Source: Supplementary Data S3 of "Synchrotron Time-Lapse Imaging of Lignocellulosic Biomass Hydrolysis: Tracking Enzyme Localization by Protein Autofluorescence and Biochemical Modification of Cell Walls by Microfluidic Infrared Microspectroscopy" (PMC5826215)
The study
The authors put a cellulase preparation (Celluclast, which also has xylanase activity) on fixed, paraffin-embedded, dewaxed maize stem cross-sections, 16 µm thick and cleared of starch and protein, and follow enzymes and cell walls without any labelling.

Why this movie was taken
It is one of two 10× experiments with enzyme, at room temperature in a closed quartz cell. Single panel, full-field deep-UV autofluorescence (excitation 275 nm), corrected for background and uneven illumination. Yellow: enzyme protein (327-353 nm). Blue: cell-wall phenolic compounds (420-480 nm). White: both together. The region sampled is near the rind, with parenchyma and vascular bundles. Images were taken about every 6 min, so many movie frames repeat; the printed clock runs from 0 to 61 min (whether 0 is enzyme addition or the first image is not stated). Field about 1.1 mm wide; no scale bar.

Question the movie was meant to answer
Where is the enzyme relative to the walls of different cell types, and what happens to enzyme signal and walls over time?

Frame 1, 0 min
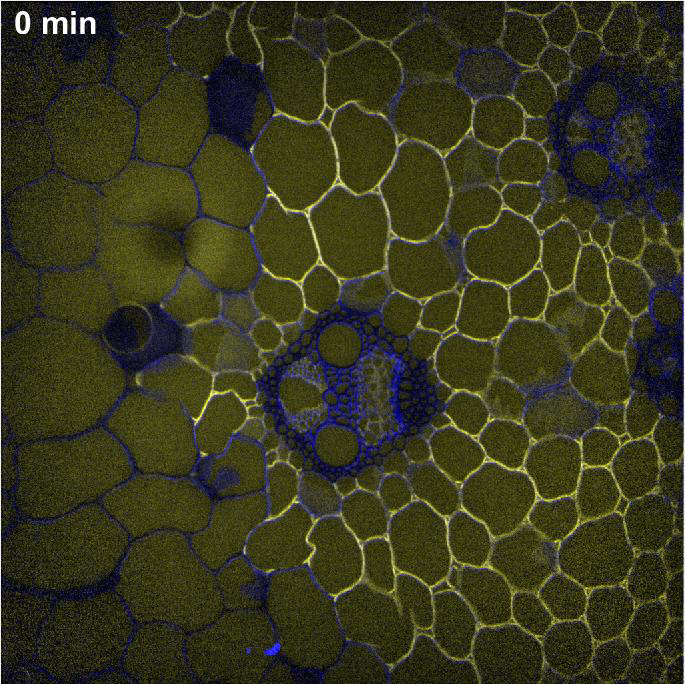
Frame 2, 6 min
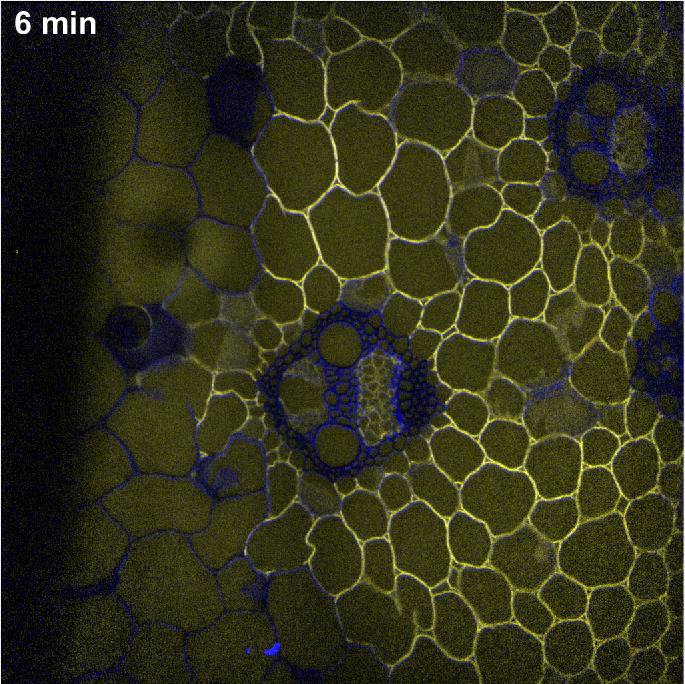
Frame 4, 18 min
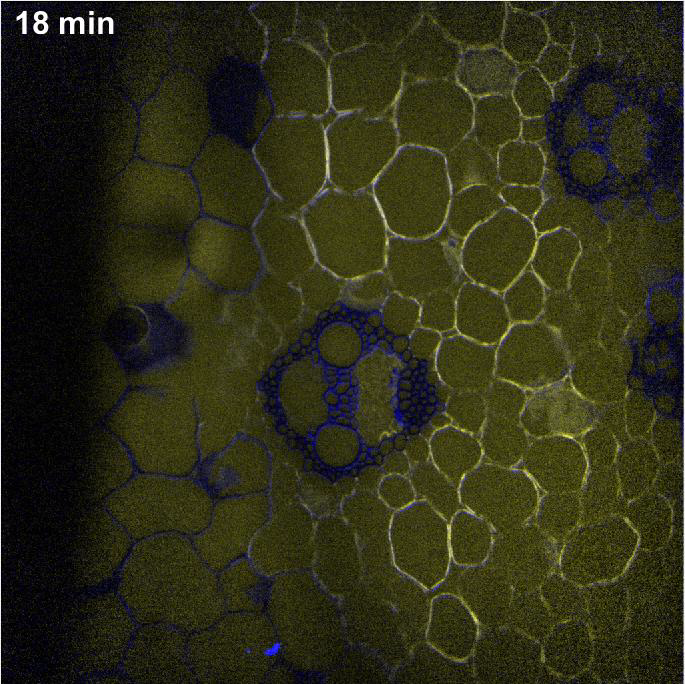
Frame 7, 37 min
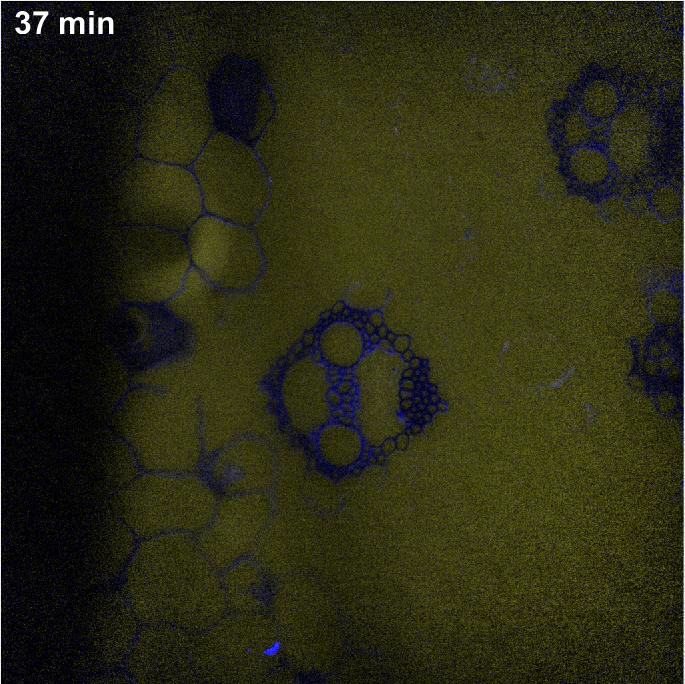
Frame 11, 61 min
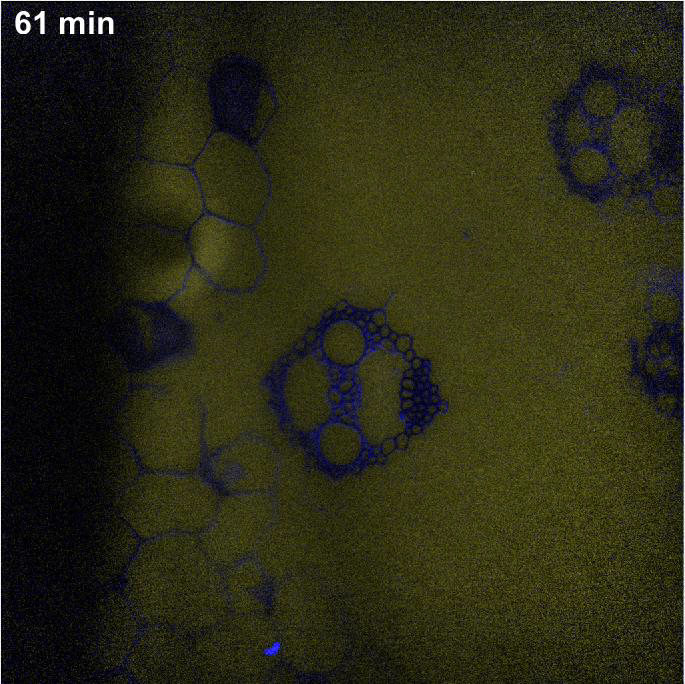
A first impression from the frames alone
Interface walls carry a protein coat, lose it, and still survive as phenolic walls. Seen: the rindward walls of these pith-side cells carry protein or mixed signal from 0 to 18 min, keep a pale remnant at 24 min, and then persist as closed, thinner phenolic outlines to 61 min. Coated walls joining them are lost up to the junctions. Enzyme capture therefore does not always end in loss of the wall. Inference: the two wall layers at the interface may differ, with the rindward cell's accessible layer stripped and the pith-side cell's own layer left, so accessibility would switch within a single shared wall. Alternative: non-productive binding to a resistant wall, followed by release. The notes describe survival of shared walls but do not treat the loss of coat from them as a layer-resolved event.

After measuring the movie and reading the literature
Border walls briefly hold enzyme; most survive
In two maize stem sections, 14 of 20 measured walls shared by digestible and lignified cells took up a weak enzyme signal and then lost it, and 11 of those 14 survived as dimmer walls; the movies cannot show whether only one face was eaten.

In a maize stem section given cellulase, digestible parenchyma walls below the rind take up enzyme and vanish, while lignified pith walls take up none and stay. The question was what happens to walls shared by the two cell types.

The proposed reading, that only the rindward face is loaded and stripped, failed the test that could be run. In the closed cells the coat looks rindward. But the enzyme image is displaced upward relative to the phenolic image by 0.25 to 1.5 pixels in both movies. Over 20 border walls the side difference follows image direction, and the rind term has the wrong sign, -4.5±2.4. The same test recovers a simulated one-pixel rindward coat at +10.6±0.9. Smaller offsets are beyond these data. An earlier correction gave 13 of 13 walls in favour, but none of them faced up in the image.

The plain observation holds in part. Of 20 border walls, 14 carry a yellow peak clearly above empty-lumen lines, and all 14 lose it. It is weak: the median over all 20 is 23 units, against about 0 for lignified walls and at least 124 for fully coated walls. Eleven of the 14 survive: eight of eight in S2 and three of six here, including the two closed cells named by the reader. The other three, around the lower pocket, nearly disappear, as does an uncoated wall there. Survivors dim; I could not show that they thin.

Border walls keep about half of their integrated phenolic signal, lignified walls 87% (p=0.001, coated border walls). But border walls without a detected coat dim just as much, 0.46 against 0.47. So dimming belongs to the border position and is not shown to follow from the enzyme seen on that wall. Lignified walls beside the lower pocket also dim, so defocus contributes there.

A composite wall, one digestible half lost and one lignified half kept, is still the most economical account, at about even odds. Splitting of abutting coated walls at 40x fits it. Graded lignification across the border is close behind; non-productive binding is less likely. Which layer took the enzyme is untested.

The paper shows these cells in Figs 5 and 6. Its measured regions and curves (S1, Figs 7 and 8) have no border class, and its statement that lignified walls carry no enzyme and are unaltered passes over them. Selective loss of a non-lignified layer beside a lignified one is known in willow tension wood. This is a modest new case, in two sections, that needs registered 40x images across the border.

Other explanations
(a) Graded partial lignification through the whole border wall, partly digested on both faces: about 30%. For: weak, patchy and, in cells A and B, late uptake; near-total loss of 3 coated walls. Against: the neighbouring lignified walls change less. Not separable from the composite wall at 10x.
(b) Non-productive binding to a resistant wall, then release: about 10%. For: 11 of 14 walls survive, and blue loss is unrelated to the coat. Against: interface walls dim more than lignified walls, which bind no enzyme.
(c) Tilt, overlap or defocus in the 16 µm section as the main cause of coat or dimming: about 10%. For: edges blur, and lignified walls beside the S3 lower pocket also dim. Against: narrow continuous profiles, repeat in S2, and the difference from lignified walls holds for blue integrated across the wall.
(d) Separate question, apparent one-sidedness: misregistration is very likely the cause (about 90%). The enzyme channel is displaced 0.25-1.5 px (0.4-2.4 µm) upward relative to blue in both movies. Over 20 walls, the early-minus-late side difference follows image vertical (-12.2±2.5) and the rind-facing term is -4.5±2.4, the wrong sign; 9 of 20 positive, p=0.81. A simulated 1 px rindward coat returns +10.6±0.9 and zero shift -0.1±0.5.

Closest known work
Nearest: PMC5826215 (source, opened): coated walls vanish and lignified walls stay. Left as new: the shared border wall as a third, intermediate case (14 of 20 coated, 11 of 14 surviving), and a channel offset that makes sidedness unreadable.
PMC8218511 (opened, passages): cellulase removes the non-lignified gelatinous layer of willow tension-wood fibres, with no apparent change in secondary walls and middle lamellae; same selective loss beside a lignified layer, but within one fibre wall and without enzyme imaging.
PMC5345003 (opened, passages): labelled cellulase binds secondary wall and parenchyma and is excluded from lignified middle lamella in pine sections; no time-lapse of a shared wall.
PMC3068087 (opened, passages): lignin highest in middle lamella and cell corners of sugar cane, pith readily digested; chemistry, not enzyme tracking.
Ding et al. 2012 (not opened; as cited in the source paper): enzymes do not bind lignified maize walls.
No paper found in 10 searches follows a lignified/non-lignified shared wall through digestion; the search covers titles and abstracts of open papers only.

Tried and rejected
1. Reading sidedness from zoomed images: in S3 cell A the coat looks rindward, but S2 walls facing down look coated pithward. Rejected.
2. A fixed upward registration gave 13 of 13 walls rind-sided. All 13 faced right or down, and 4 of 6 lignified walls showed similar residuals in the same image directions. Adding seven more walls, six of them facing up, and early-minus-late pairing removed the effect.
3. Dark-dip registration on lignified walls gave larger shifts (about -2.75 px) than coated walls, so no single correction serves both.
4. 'Dimming because of the coat': coated and uncoated interface walls dim alike. Rejected as evidence; a thin coat masked by the dark dip of a lignified wall could explain it (inference).
5. My first version counted 16 coated walls and said that two pocket walls were lost. With the lumen null, two borderline walls drop out, and four walls (three coated) end near the null.
Limits: hand-picked walls, not independent; two sections; 8-bit compressed display data; the lignified controls include only 3 in S2; the injection test is idealised; some coated controls lose their trace when they move.

